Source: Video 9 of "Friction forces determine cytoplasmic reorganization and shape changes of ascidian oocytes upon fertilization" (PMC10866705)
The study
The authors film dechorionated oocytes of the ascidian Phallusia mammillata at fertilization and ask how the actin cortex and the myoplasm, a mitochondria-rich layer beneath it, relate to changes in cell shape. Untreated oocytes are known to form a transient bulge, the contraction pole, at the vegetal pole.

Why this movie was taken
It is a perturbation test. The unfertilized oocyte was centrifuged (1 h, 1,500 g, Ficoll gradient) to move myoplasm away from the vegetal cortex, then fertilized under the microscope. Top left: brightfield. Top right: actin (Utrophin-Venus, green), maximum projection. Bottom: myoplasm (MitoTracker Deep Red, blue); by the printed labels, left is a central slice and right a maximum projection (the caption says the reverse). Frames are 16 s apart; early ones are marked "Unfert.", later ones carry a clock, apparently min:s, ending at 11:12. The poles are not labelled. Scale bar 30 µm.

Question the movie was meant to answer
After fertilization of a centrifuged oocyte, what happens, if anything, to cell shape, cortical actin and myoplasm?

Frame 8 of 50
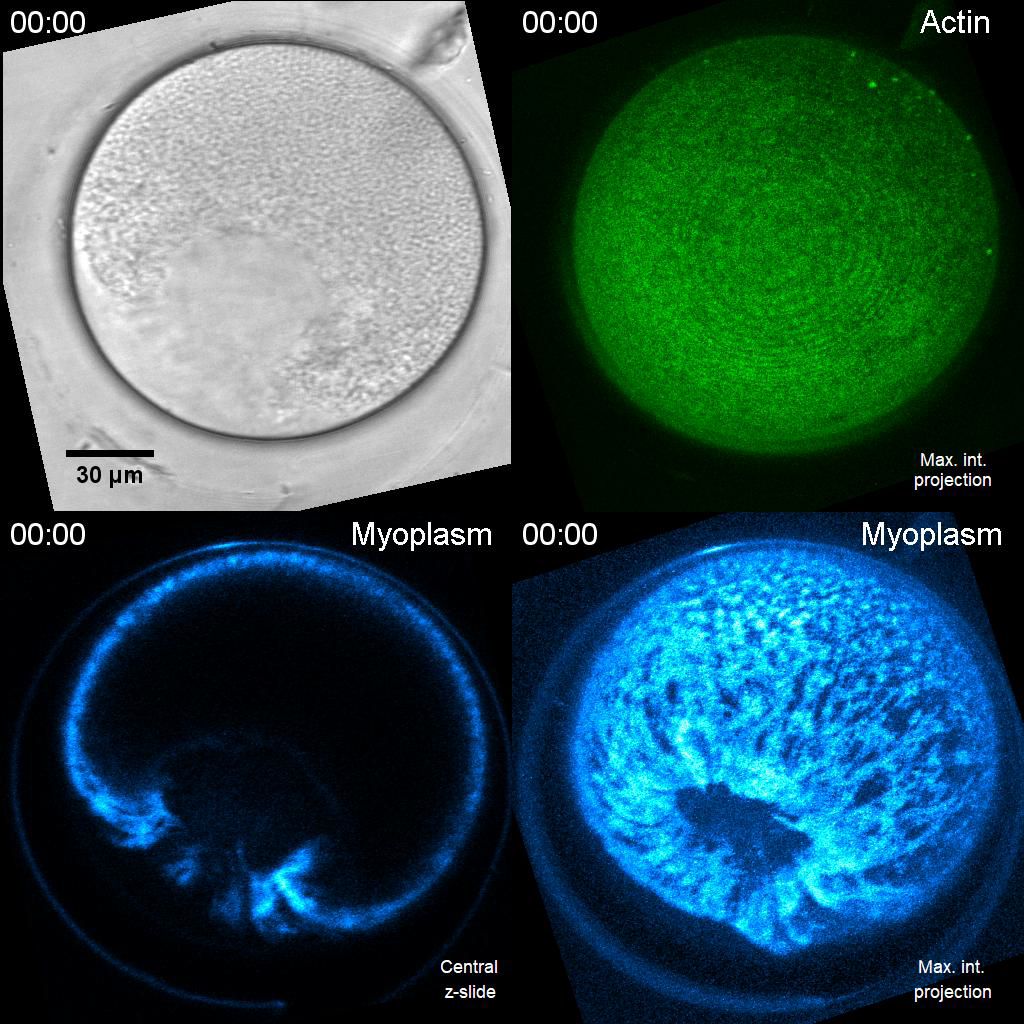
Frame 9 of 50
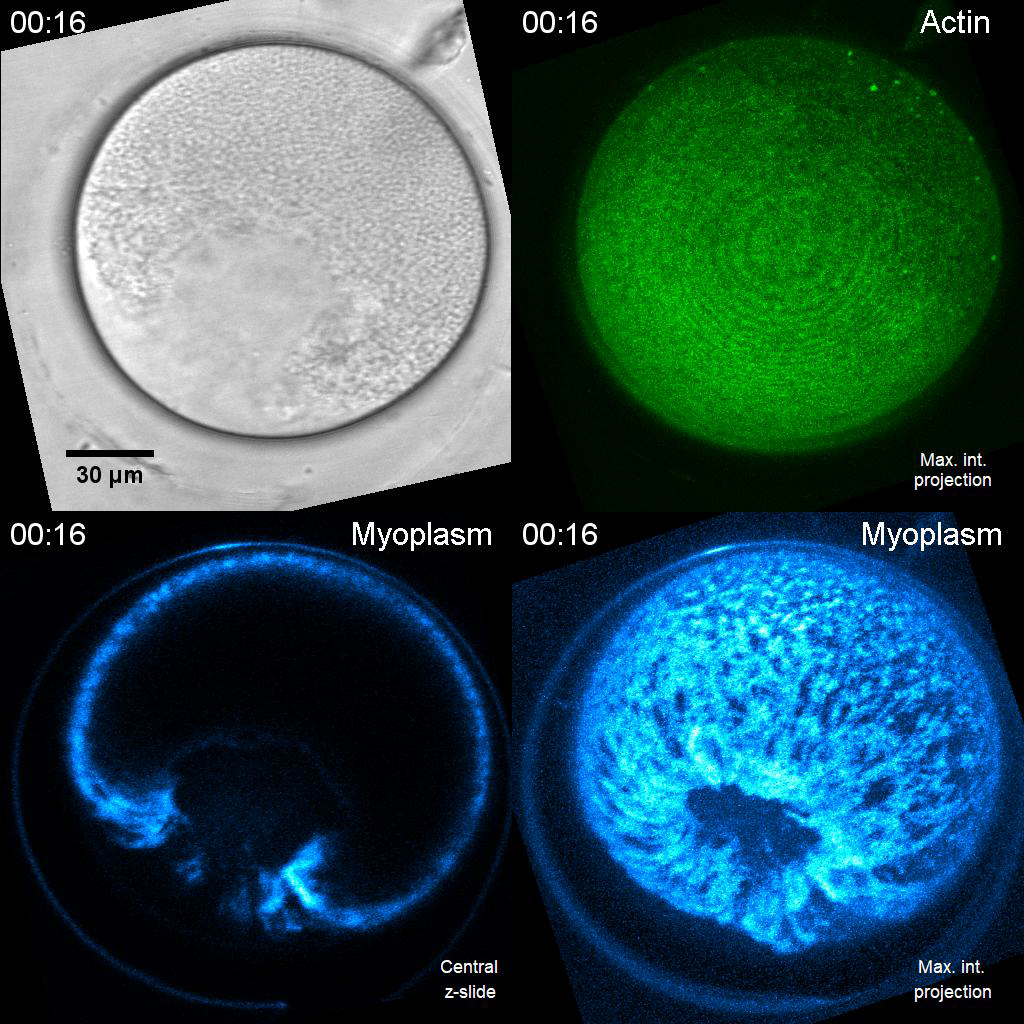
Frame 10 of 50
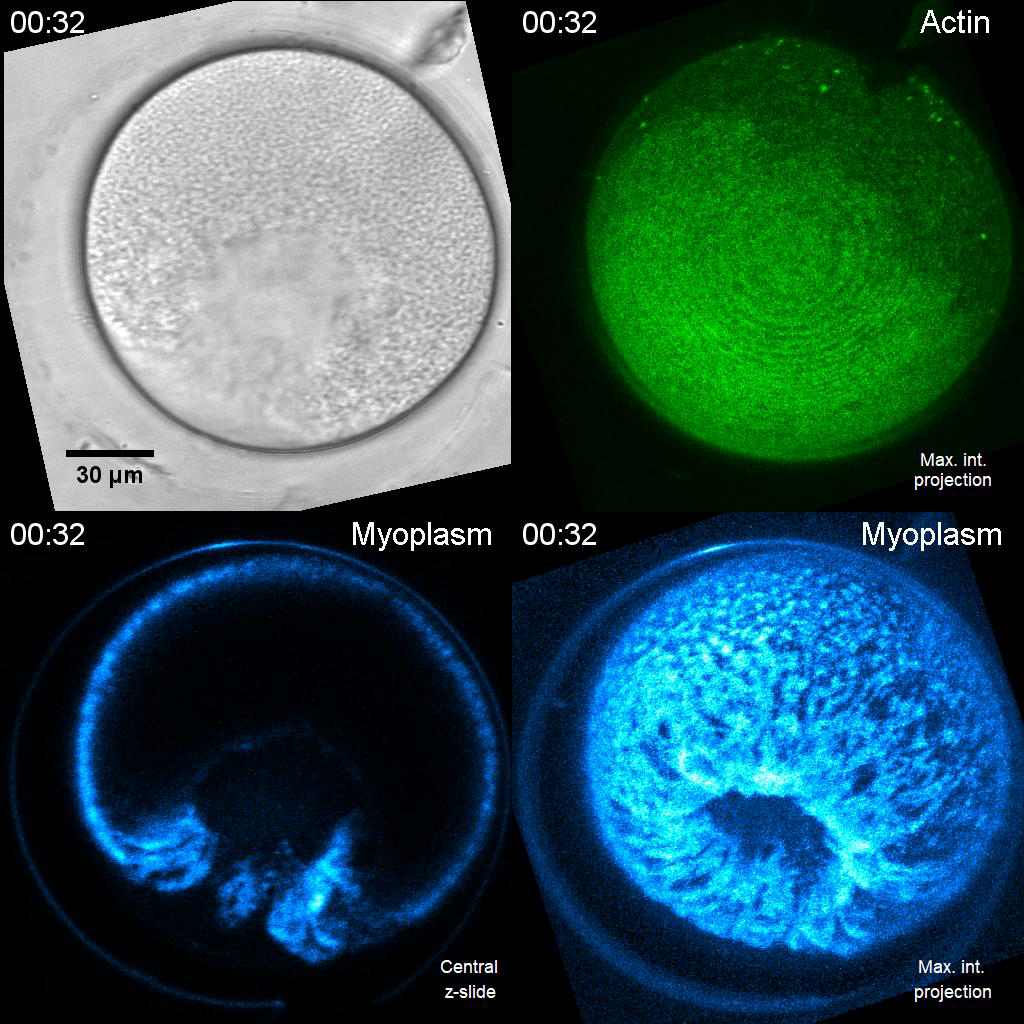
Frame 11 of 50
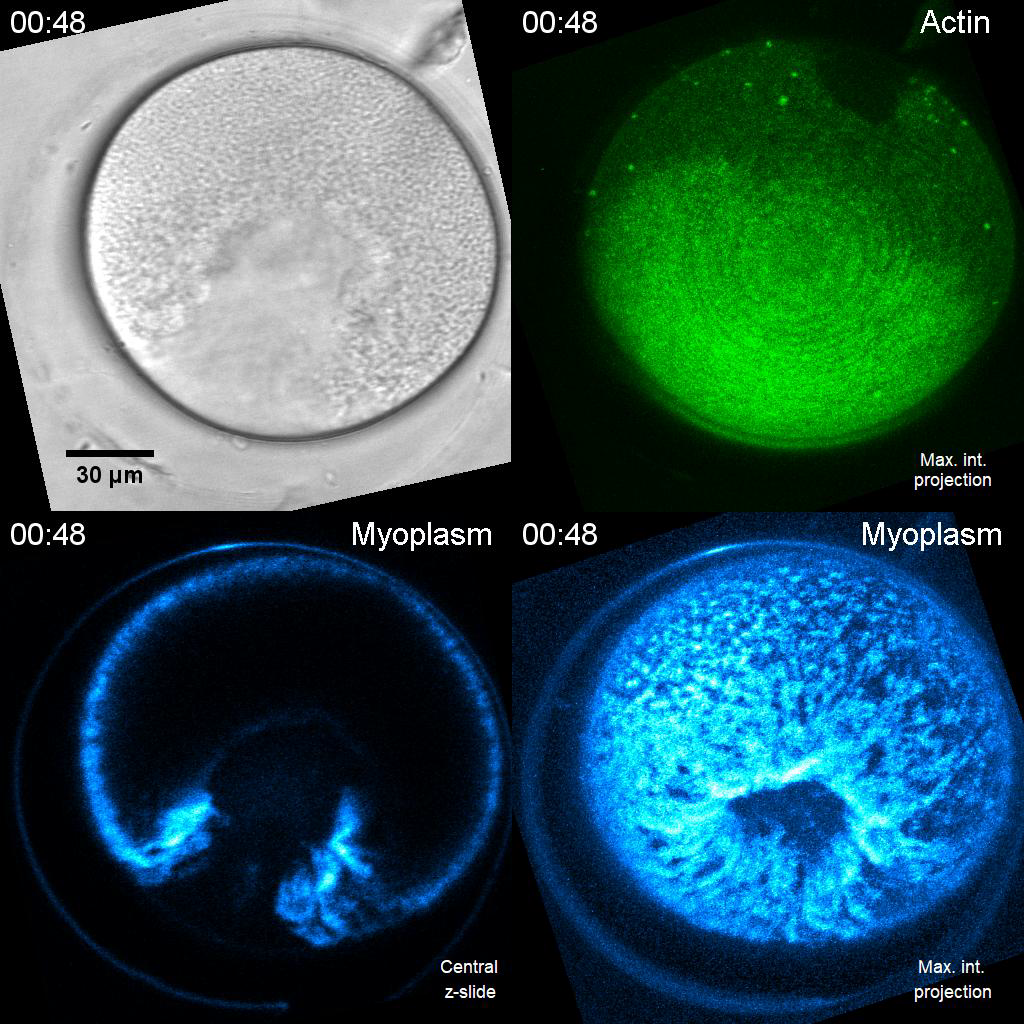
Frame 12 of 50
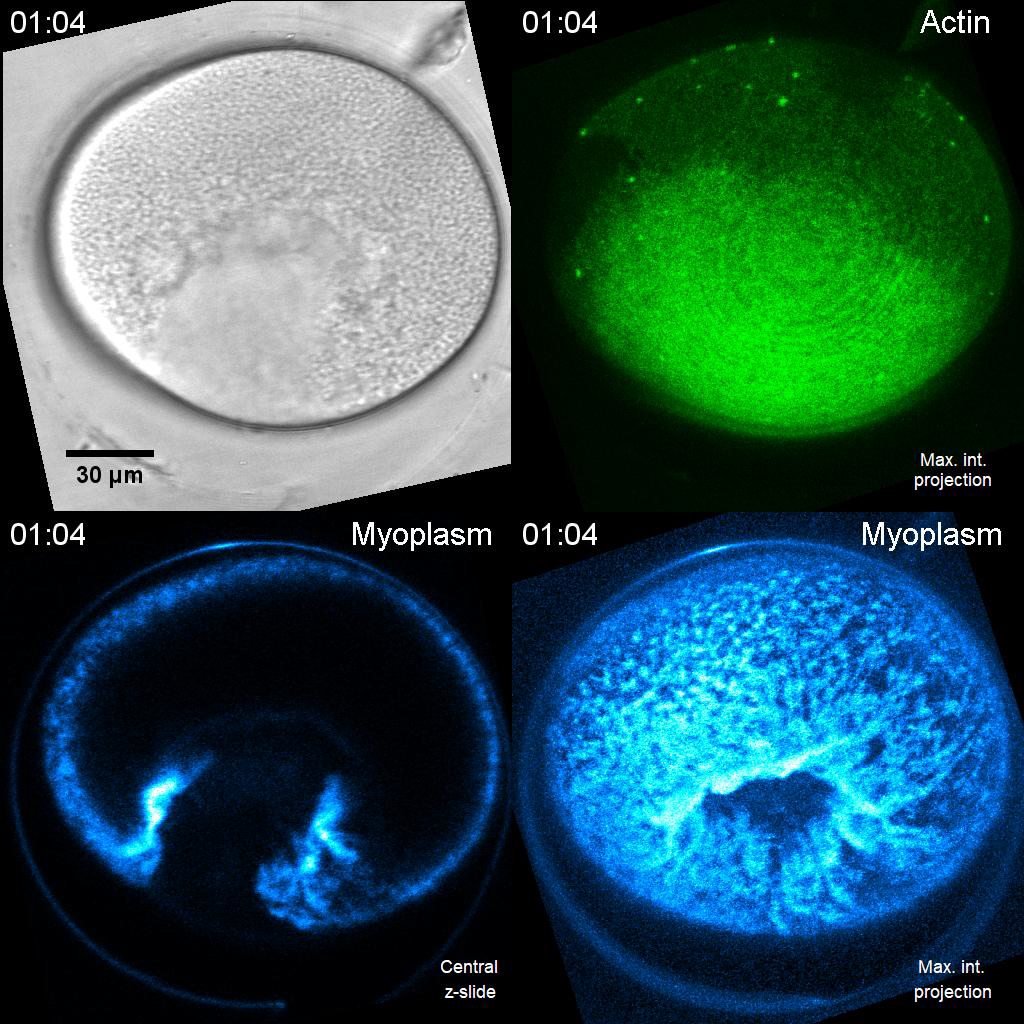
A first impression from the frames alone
A faint MitoTracker arc joins the folds, so the myoplasm 'gap' may be a detached, inward-bowed layer rather than a hole. Seen: a thin, very dim arc spans the space between the folds. It is hinted at before time zero, clear at 00:16-01:04, broader and weaker during the hold, and crisp again from about 06:40. It follows the inner border of the granule-poor cytoplasm and changes shape with it, which argues against a fixed reflection. The notes do not explain it. Inference: centrifugation may have lifted a thin mitochondrial or ER-rich sheet off the cortex, with smooth material between cortex and sheet. The perturbation would then be a loss of cortex-myoplasm contact as well as a displacement of myoplasm. The sheet could still carry in-plane load between the folds, which would help explain why the folds persist. Alternatively, the arc is interface scatter, weak dye in membranes, or blur from the rim above and below the slice.

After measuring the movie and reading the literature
Faint mitochondrial-dye line bounds the displaced clear zone
In the one centrifuged sea-squirt egg filmed, a faint line of mitochondrial dye lies near the boundary between a clear cytoplasmic pocket and the granular egg interior; it is real and fits the paper's own report that the mitochondrial layer was pushed inward, but what it is made of and whether it carries force are untested.

An ascidian egg normally carries its mitochondria-rich myoplasm against the vegetal cortex. This egg was centrifuged first, leaving a pocket of clear cytoplasm flanked by folded myoplasm. The first reader saw a very faint MitoTracker arc over the pocket and asked whether the gap is really a detached layer.

What could not be tested comes first: there is no z-stack, no second label in this egg, no no-dye control and no cut. What the arc is made of, whether it is a closed dome and whether it carries load all remain open.

The arc itself is real. It is found in 50 of 50 frames of the single centrifuged oocyte filmed, on 10-16 of 25 rays before contraction and 18-23 from frame 12, but on at most 3 of 25 in 3 of 3 uncentrifuged movies. It stands about 20 units above the yolk early and 55-70 late, against a noise 95th percentile of 5. It moves broadly with the smooth zone, but this is threshold-dependent: r = 0.71-0.96 at higher thresholds and near zero at the lowest, with only moderate frame-to-frame agreement. Glare is unlikely: the arc is dimmer beside the bright bridge (54) than after it has gone (71).

Two details alter the description. In frames 14-31 a much brighter, beaded bridge joins the fold tips beneath the arc. And the arc was not traced to the right fold tip; its nearest clear part lies 10-15 um further in.

The paper already makes the central point: myoplasm was displaced from the vegetal cortex inward, while cortex and ER stayed. Extended Data Fig. 8C shows by antibody an inward-bowed layer in 2 of 2 centrifuged oocytes, continuous in the unfertilized one and with a dimmer roof in the fertilized one. That antibody labels a mitochondrial protein in ascidians. The faint arc is visible, unremarked, in Fig. 6a.

I therefore infer, by analogy, that the arc is the thin edge of the displaced layer near the yolk border (about 55%). Against this, it is at most about 16% of rim brightness and no mitochondria are resolved. Dye gathered at the boundary is the main rival (about 25%); the well wall glows at similar brightness. An ER sheet is disfavoured because the ER label stayed at the surface. The projection does not decide whether the arc is a dome, and nothing measured here supports a load-bearing role.

What is left beyond the paper is descriptive and rests on one oocyte: the arc's persistence, its late brightening and the transient second bridge.

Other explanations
1. Dye or autofluorescence gathered at the yolk boundary without mitochondria: about 25%. For: weak signal; the well ring outside the cell reads 48-99 units in this channel, similar to the arc; the lens is hazy early on. Against: NN18 layer in a similar place in 2 of 2 other oocytes. No-dye control not available.
2. Blur, glare or scatter: about 12%. For: large yolky egg, bright folds nearby, the line is broad and merges with haze in the hold. Against: two-sided narrow ridge late; arc 54 when the adjacent bridge is 142, and 71 when that position reads 22, with slice mean unchanged at 72-73.
3. ER sheet lifted with the myoplasm: about 7%. Against: the phospho-S6 ER label stays at the surface and no dome is seen in 2 of 2 centrifuged oocytes (text). A weakly labelled film is not excluded, and the myoplasm contains ER sheets by EM.
4. Fixed reflection: under 1%; the arc shifts by tens of pixels with the cytoplasm while the outer ring looks stationary.
Load-bearing sheet: 0 mechanical tests. The arc bows inward and was not traced to the right fold tip, which does not favour a taut tie, but images alone cannot exclude it.

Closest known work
Nearest: PMC10866705 (opened, the source). Same: the inward displacement of myoplasm away from cortex and ER, stated and imaged. Differs: does not mention the faint arc, its brightening or the transient bright bridge; these small descriptive points, in 1 oocyte, are all that is left as new. PMC3542361 (passages opened): NN18 labels mitochondrial ATP synthase in ascidians; myoplasm can be isolated as a unified mass; no centrifuged living oocytes in those passages. PMC8884010 (keyword passages opened): actin and myoplasm in the first cycle; nothing on a detached layer found. PMC11520962, PMC8918112: search openings only. Older work on centrifuged ascidian eggs was not found in the open collection and remains unchecked.

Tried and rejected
Brightfield edge at low thresholds: correlation collapses to 0.16, 0.33 and -0.07; kept in the report as a measurement against tight tracking. First control detector: non-specific, it scored up to 12 rays in the normal movie at the diffuse animal side; replaced by the vegetal-sector version. Projection hole as a test of a closed dome: undecided. Fold-tip detection failed in frame 20, and a second fold-edge search found no fold on the sampled rays, so the right-end gap rests on the a check tips and a check arc peaks. Automatic scale-bar measurement failed. Literature searches found no description of the arc.

